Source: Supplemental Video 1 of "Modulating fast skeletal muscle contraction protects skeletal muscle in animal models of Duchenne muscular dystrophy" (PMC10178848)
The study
The authors use EDG-5506, an inhibitor of fast skeletal muscle myosin, to ask what role fast-fibre contraction plays in muscle that lacks dystrophin. They work with isolated muscles, mice and dogs.

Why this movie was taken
It belongs to the ex vivo lumbrical experiments. A lumbrical muscle from an mdx (dystrophin-deficient) mouse is mounted horizontally to a force transducer at 25 °C, with sarcomere length set to 2.5 µm. The described protocol is 12 isometric tetanic contractions, each a 1 s stimulus at 125 Hz, 1 min apart, with muscles preincubated for 1 h with or without EDG-5506. The caption and frames do not state the treatment; this is probably the vehicle control, but that is unsure. Single panel, camera view of the whole muscle narrowing to the left; no fluorescent marker is described, and the small pink mark is not explained. Scale bar 200 µm. No clock is printed, and the file contains many repeated frames, so playback time may not be real time.

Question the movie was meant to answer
Does the appearance of the muscle fibres change over a series of contractions, and if so, how and where?

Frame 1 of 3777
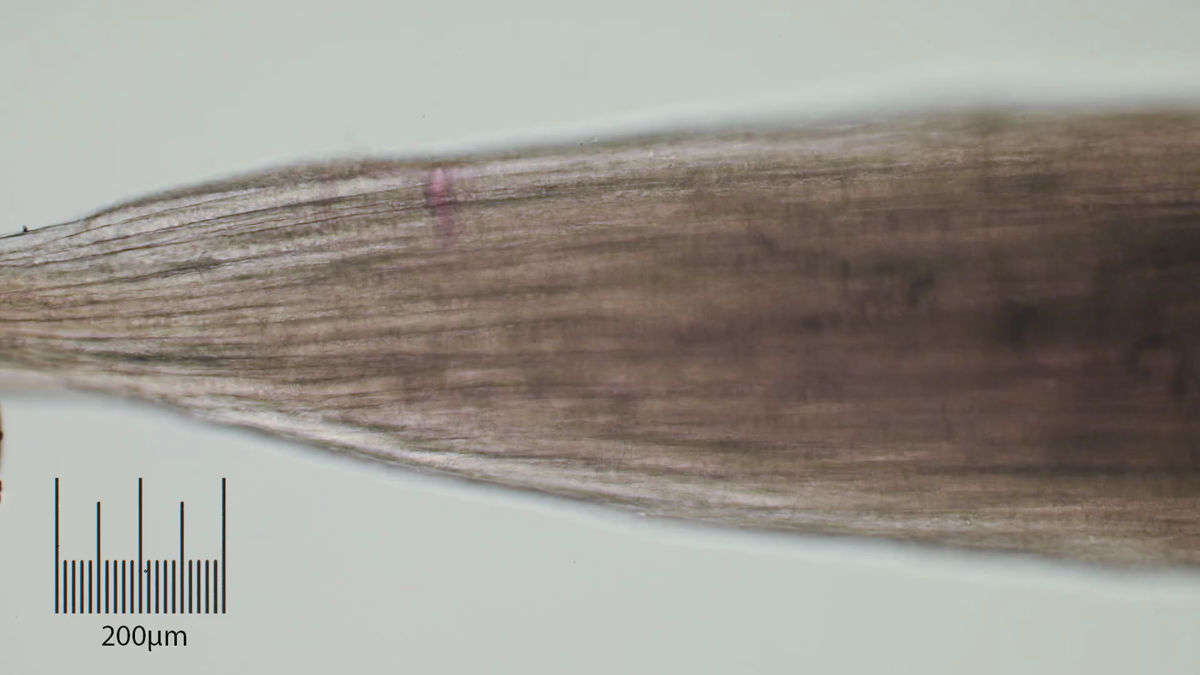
This is a whole mdx lumbrical, a small, predominantly fast-twitch muscle, whose fibres run side by side and converge toward the narrow end, where they presumably insert on tendon. In a tetanus, action potentials release calcium from the sarcoplasmic reticulum, troponin exposes actin, and myosin pulls. The transducer holds the muscle's ends, so the contraction is isometric overall, although fibres can still shorten somewhat by stretching tendon or weaker segments.

Dystrophin normally ties cortical actin through the dystroglycan complex to laminin outside the fibre, spreading force sideways and supporting the sarcolemma. Without it, fast-fibre contraction can tear or leak the membrane. In other dystrophic preparations, the calcium that enters can drive local hypercontraction. The experiment asks whether repeated tetani produce such lesions; EDG-5506 would test whether fast myosin force causes them, though this muscle's treatment is not stated.

The muscle appears to be at rest before stimulation, though one frame cannot prove it. Its fibres run straight and continuous, with no clear dense clots, breaks or retracted ends. The belly transmits less light mainly because more fibres overlap there, and its diffuse dark patches are out of focus, so deep pre-existing damage cannot be excluded. These patches are the baseline for judging later change.

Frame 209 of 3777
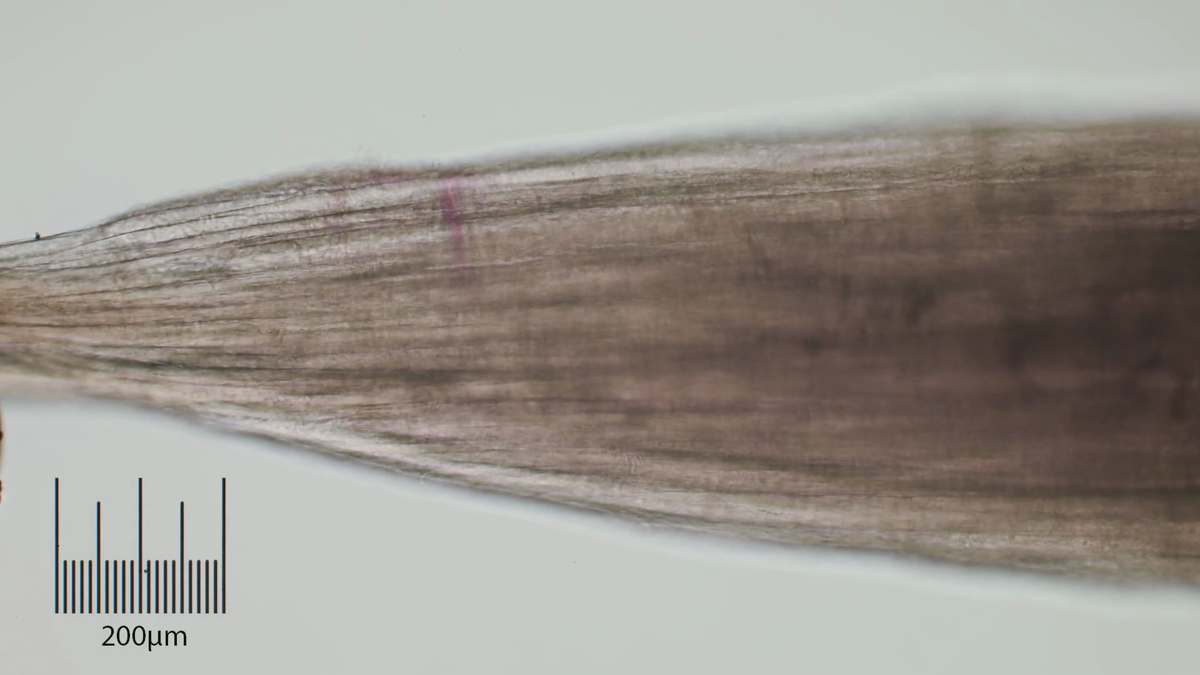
The muscle rests motionless for about 180 frames, then contracts once, briefly, and is already relaxing when this interval ends. At the peak the whole muscle lifts and its lower belly border swings out by about 40 µm; more than half of that is given back within the next 25 to 30 frames. A fast-fibre tetanus should look like this: calcium release, cross-bridges pulling on compliant tendon, then calcium reuptake and recoil.

Recovery is not complete. Fibres near the narrow end and the surface mark settle about 13–17 µm closer to the belly, while the dark patches in the belly scarcely shift along the fibre axis, so the stretch between mark and belly is roughly 2–3% shorter. A fixed object beside the tendon stays put, which argues against camera drift. A first contraction commonly takes up slack in the tendon and its attachment, the likeliest cause, though residual tension could contribute.

The fibres remain straight and continuous, without new clots or breaks. The belly patches look softer, probably because the muscle rolled or changed focus, so this isn't evidence of injury.

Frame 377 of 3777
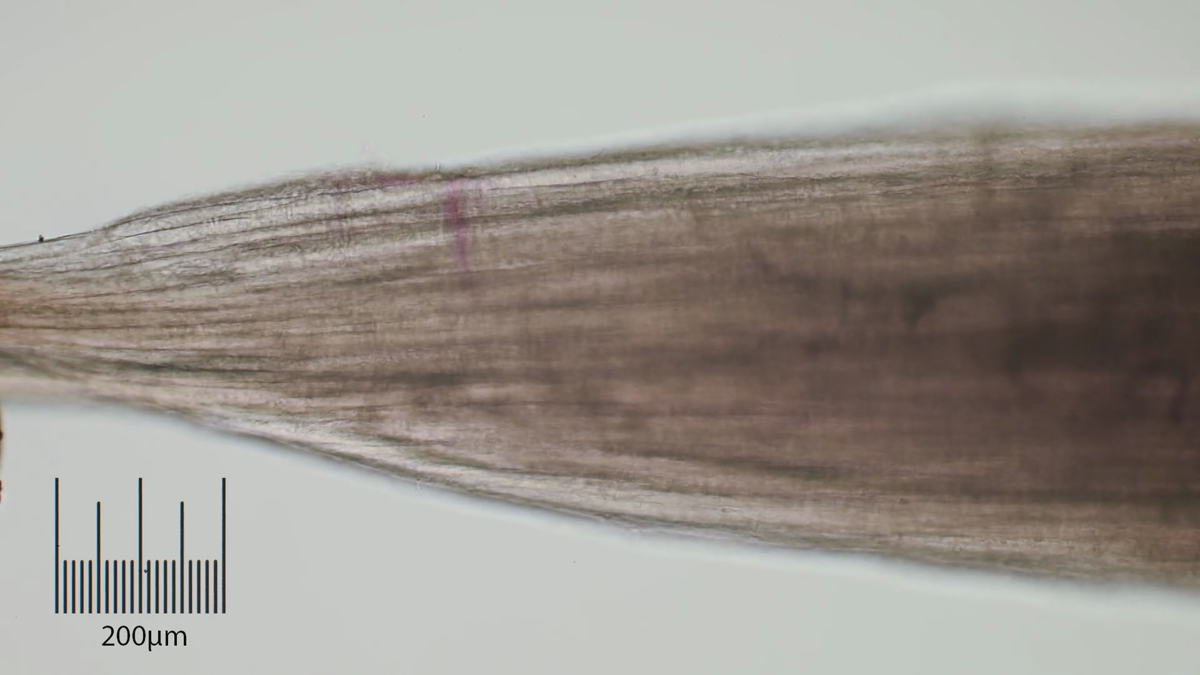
The muscle finishes relaxing, rests in its new posture, then contracts a second time just before the interval ends, about 180 frames after the first contraction. During the rest the surface mark holds its place along the fibres and the tissue only settles sideways by about 6 µm. The earlier shortening was therefore a reset of resting position and not a sustained tetanus.

The second contraction again lifts the muscle and swings its lower border outward. By the end relaxation is well under way, with the mark still about 6–7 µm farther toward the belly, material near the narrow end displaced a similar amount, and the belly patches hardly moved lengthwise. Some of this should still be tendon recoil in progress. Tendon creep, slack at the attachment or incompletely relaxed fibres could keep the rest.

The fibres remain continuous, without distinct clots or retracted ends. The belly's changed shading follows its movement, so it does not show sarcolemmal injury.

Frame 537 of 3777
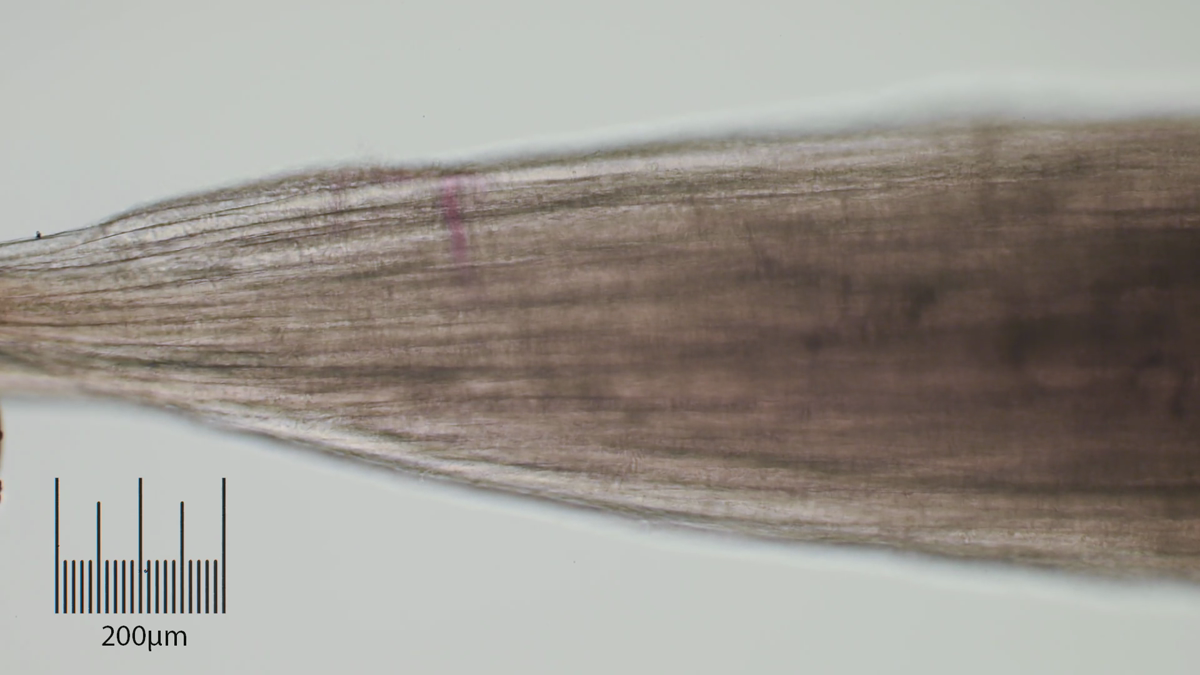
The muscle gives back part of its last displacement early in this interval, then holds nearly still, so it is probably finishing relaxation and then resting. The surface mark returns about 4 µm toward the tendon, material at the narrow end moves slightly the same way, and the belly patches barely shift along the fibres. The belly also drifts several micrometres sideways, so some of this may be rolling.

If this is relaxation, calcium is being pumped back into the sarcoplasmic reticulum, cross-bridges are detaching, and the stretched tendon is recoiling. Roughly half of the previous step was therefore probably transient. The larger, earlier displacement remains, which still fits a reset of the attachment, tendon creep or residual fibre tension; these frames can't separate them.

Fibres near the tendon look crisper because focus changed. They remain continuous, with no dense clots or retracted ends, so no structural injury is visible yet. Small membrane leaks would not show in unlabelled muscle.

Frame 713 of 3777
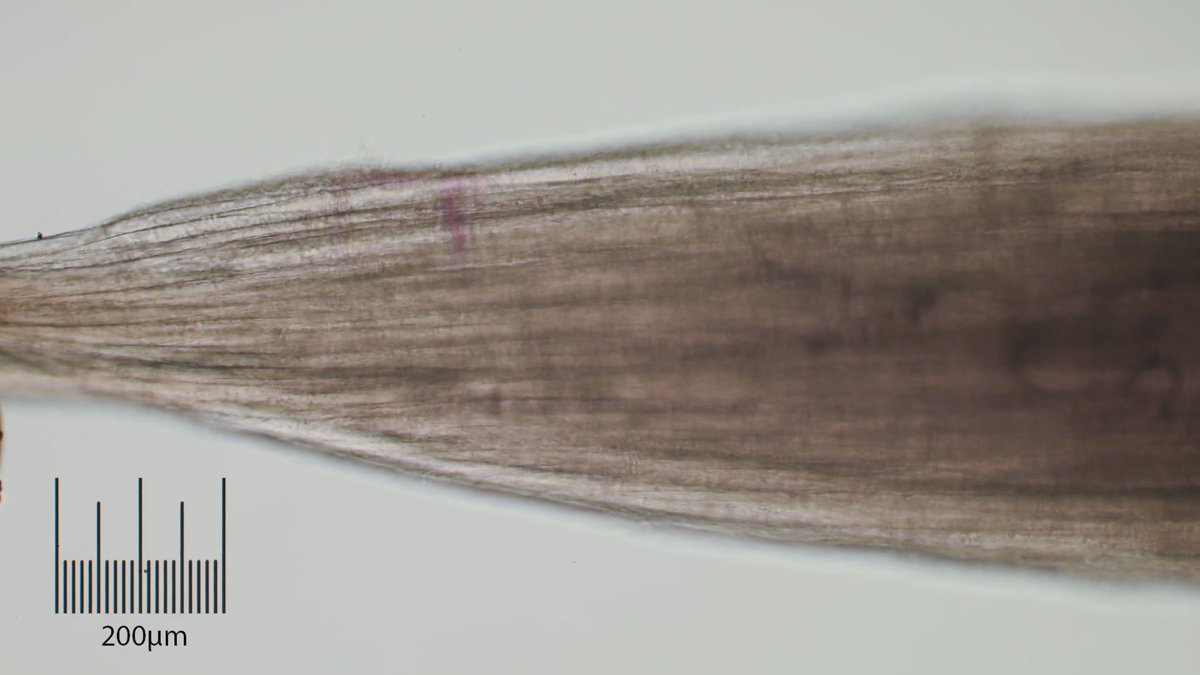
The muscle contracts a third time early in this interval, then relaxes and rests with almost no net change in length. The contraction again follows the previous one by about 180 frames, and that regular beat identifies these movements as stimulated contractions rather than chance rolling. The surface mark and the narrow end are about 8–10 µm nearer the belly just afterward, the lower border swings outward, and both recover to within about 1–2 µm of where they began. Calcium reuptake and tendon recoil are therefore still nearly complete after this contraction. The earlier displaced posture persists without growing, which argues against steady tendon creep.

In the deep belly, a rounded pale spot with a dark rim becomes clearer after the movement and stays so. It was already faintly present, so a focus change is the simplest explanation. It could instead be a local knot of overcontracted sarcomeres beginning to form, as calcium leak could produce in dystrophin-deficient fibres. If so, it should darken or enlarge over later contractions. Surface fibres remain straight and continuous.

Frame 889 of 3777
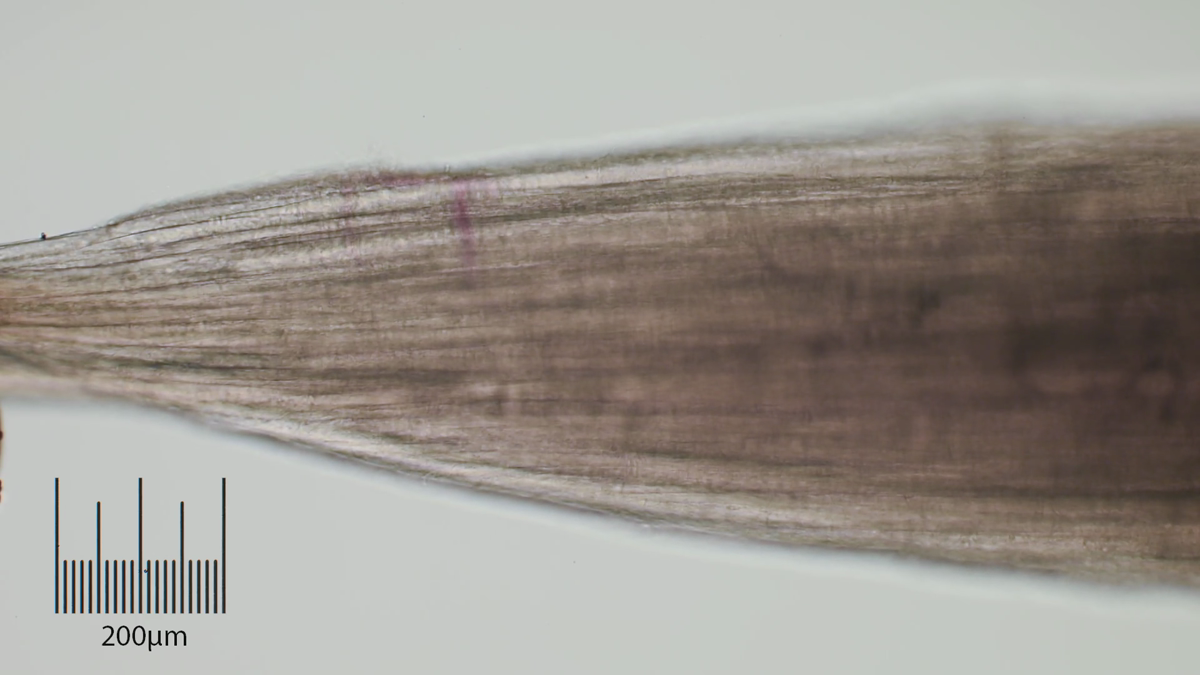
The muscle contracts a fourth time early in this interval, and its relaxation is now visibly slower and less complete than before. Just after the contraction the surface mark lies about 30 µm closer to the belly and the narrow end about 13 µm. The mark keeps most of that shift for another 20 to 25 frames, whereas after the previous contraction half was gone within about 14. It then eases back and settles about 11 µm nearer the belly, with the narrow end about 5 µm displaced.

Some fibres are therefore probably slow to relax, as impaired calcium clearance or leak would produce, or have slipped at an attachment. Upper-border fibres near the belly shift about as far as the mark while deeper patches move less, so sliding, rolling or shortening farther along the muscle could contribute.

The pale, rimmed spot in the deep belly is fainter, which weakens the idea of a growing hypercontraction knot. A dark patch above it appears only during peak displacement, probably passing through focus. Visible fibres remain continuous, without dense clots.

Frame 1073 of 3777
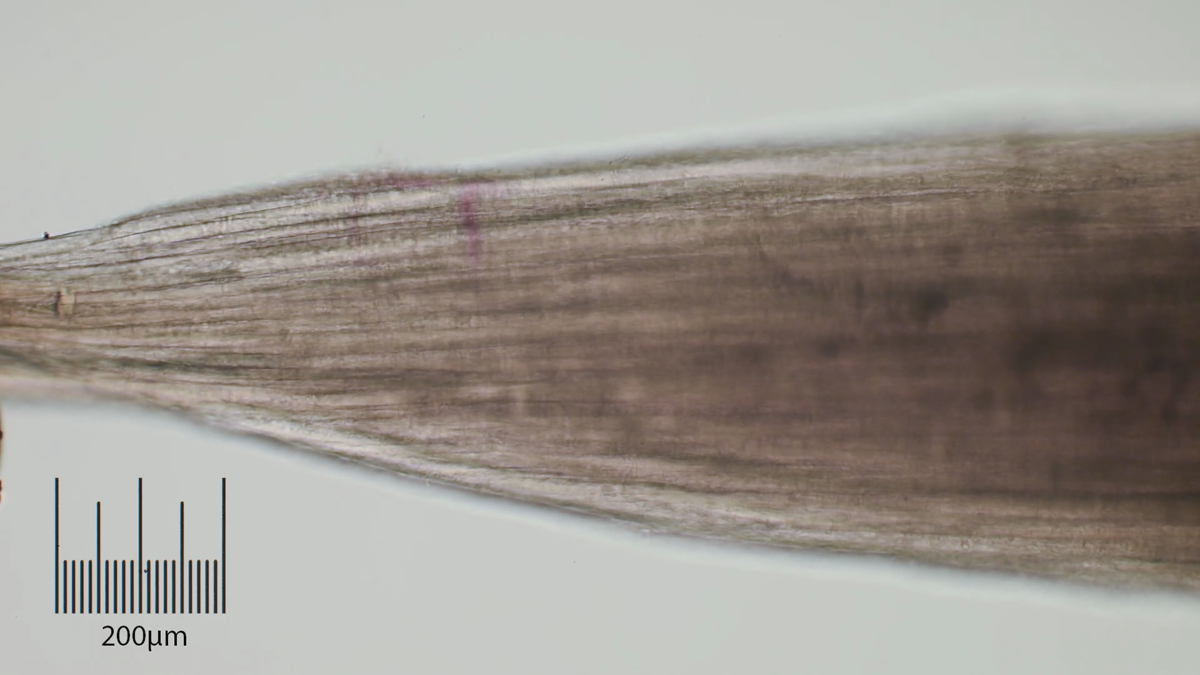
A fibre near the tendon now fails: with the fifth contraction, early in this interval, part of it crumples and its tendon end condenses into a compact body. Immediately afterward a pale, finely cross-ridged stretch about 100 µm long appears where smooth straight fibres ran before. Within roughly 40 frames a dense, squared-off body, fibre-wide and about 15 µm long, has formed at its tendon end and the ridged stretch has smoothed. The body then thickens slightly to about 20 µm and stays.

Because the body can be followed forming in place, it is unlikely to be debris or tendon material rolling into view. Overcontracted sarcomeres packing against the tendon attachment, probably driven by calcium entering through torn sarcolemma, would look like this. Calcium entry after sarcolemmal damage does hypercontract myofilaments in toxin-injured muscle (PMC11096208). Recoil of a fibre torn from its neighbouring segment is the alternative.

Elsewhere the muscle recovers well: the surface mark settles about 7 µm closer to the belly. The upper belly gains a diffuse dark patch that appeared as the belly shifted, so changed focus is the simpler explanation there. Most visible fibres are still continuous.

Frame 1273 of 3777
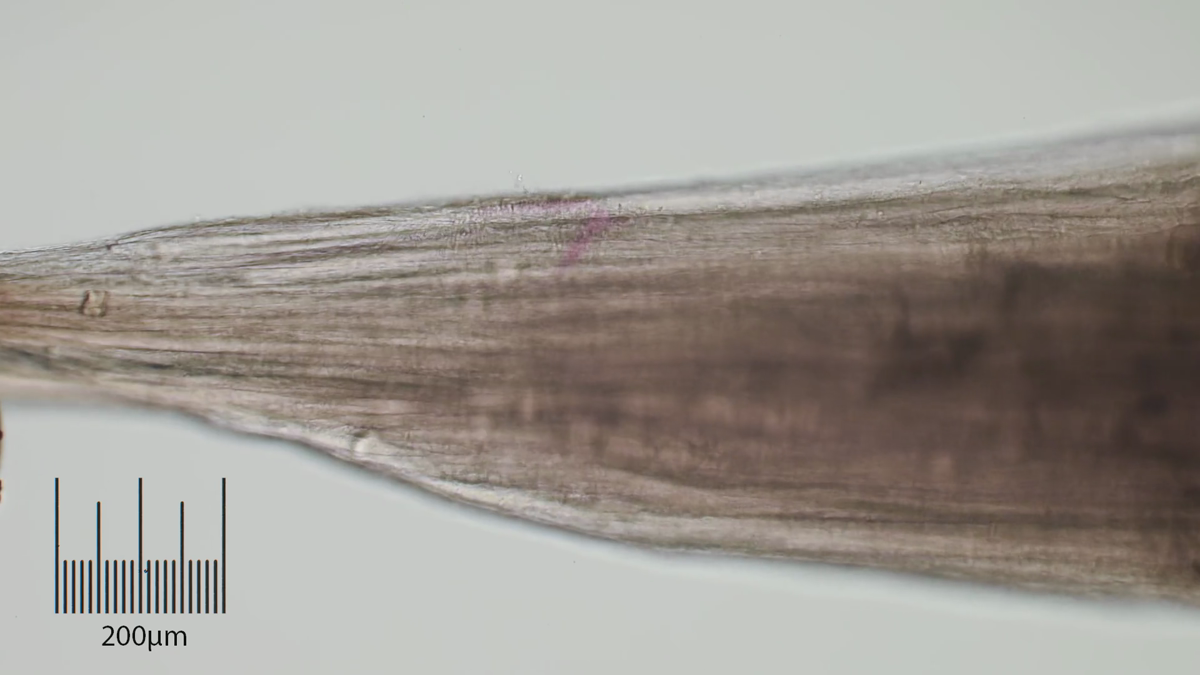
The upper tissue now slides far toward the belly while the muscle is at rest, so damage is much more likely than attachment slip alone. The slide starts with the sixth contraction, early in this interval, and continues as a smooth, slowing creep for about 120 frames afterward. The surface mark travels about 135 µm, most of it in the first 40 frames. The pale body near the tendon follows only about 35 µm, so the tissue between has lengthened by roughly 15–25%, or fibres have slid past others. The mark also tilts, so neighbouring fibres are shearing. Movement that long outlasts the stimulus suggests calcium-driven contracture farther along, or recoil of fibres that have let go.

A second compact body appears near the tendon, on the lower side, with this contraction. In the upper belly, dark, angular patches sharpen and persist, while the pale surface layer beside them crinkles, as slack fibres would. Hypercontracted segments stretching weaker neighbours would fit.

The seventh contraction, at the end, briefly straightens the bent upper border, which then bends again. Active fibres can therefore still tension this region. A pale body at the lower border appears with it; its identity is unclear.

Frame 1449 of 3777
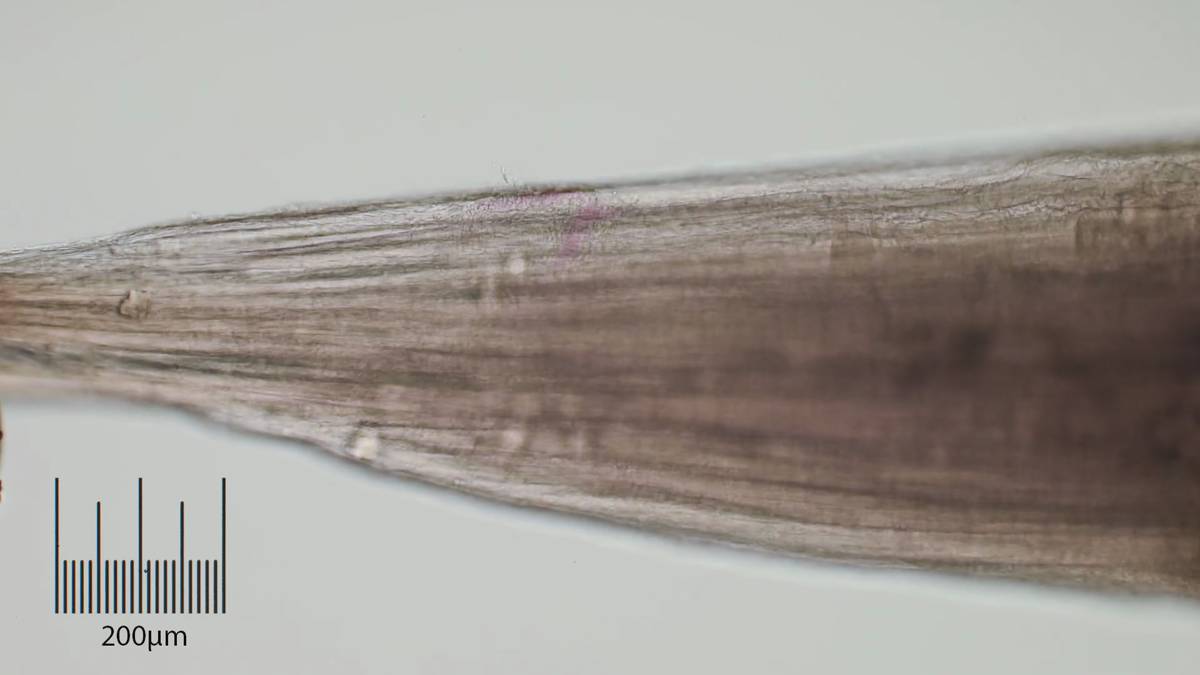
The muscle's fibres now slide independently, so tearing looks more likely than tendon slip alone. Just under the upper belly surface, a dark, square-edged fibre segment creeps about 100 µm toward the tendon, slowing as it goes. A second, fainter edge nearer the tendon travels roughly 150 µm, while deeper patches hardly move lengthwise. Rolling cannot explain that. Nearly all of this happens between two contractions, so stimulated tetanic force is not what moves them. A fibre broken farther into the belly but still anchored at the tendon would retract this way; a boundary of calcium-driven hypercontraction spreading along intact fibres is the alternative.

The pale body near the tendon creeps about 30 µm toward the belly over the same rest, then shifts some 15 µm more with the eighth contraction, late in the interval. In that contraction the surface mark slips back about 15–20 µm. The tissue between them loses roughly 10% of its length, so the stretch I reported was partly reversible, or the fibres slid past each other. The surface layer crinkles more, as slack fibres would. Several pale bodies sharpen midway along the taper; they were already faintly present, so focus contributes.

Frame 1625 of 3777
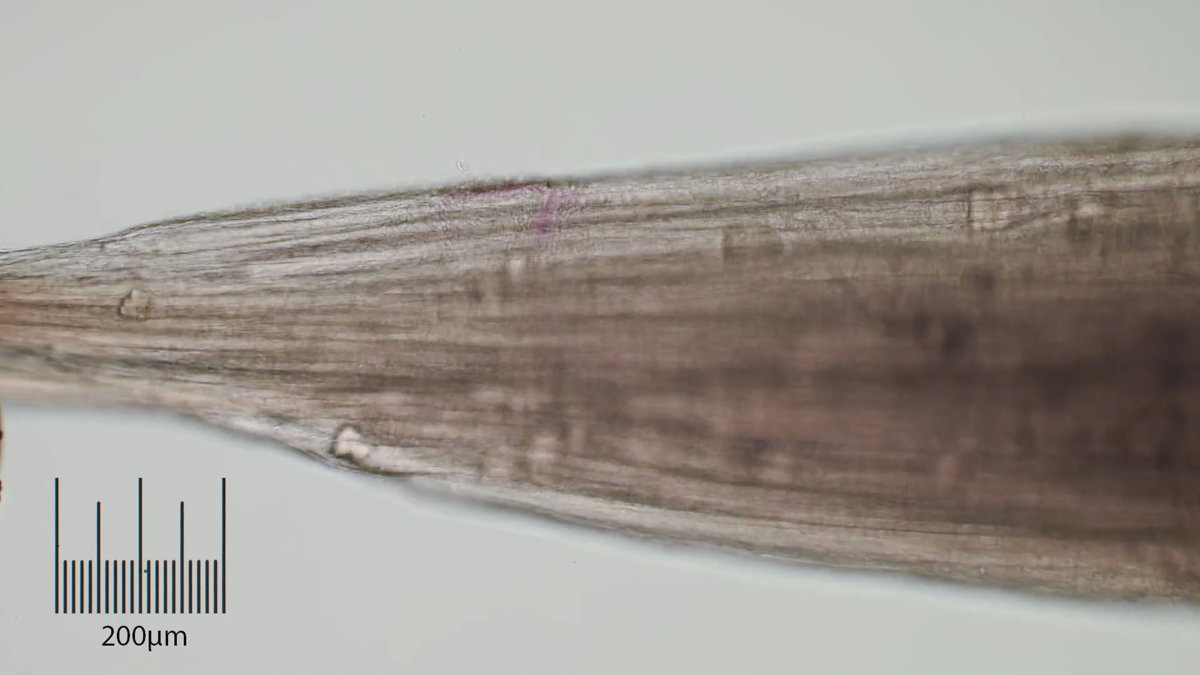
The upper surface fibres keep retracting toward the tendon, which strengthens the case that some have lost their anchorage deeper in the belly. The square edge in the upper belly holds still at first, creeps about 40 µm, then jumps about 80 µm. The edge nearer the tendon slows over some 90 µm, then jumps another 30 µm. The pale body beside the tendon stays put and deep patches move little lengthwise, so tissue between the tendon and the nearer edge has lost about 15% of its length.

The late jump coincides with a wider upper belly and is probably a contraction. The surface mark now moves tendonward, totalling roughly 40 µm, the reverse of its early displacements, as expected if fibres pull only against their tendon attachment.

Both edges now look like short blocks: the upper a pale box behind a dark face, the lower darker. These could be retraction clots, the pale box perhaps an emptied fibre sleeve. Intact fibres with spreading hypercontraction remain possible. At the lower border, the pale body lengthens into a ragged strip, perhaps a second damaged site.

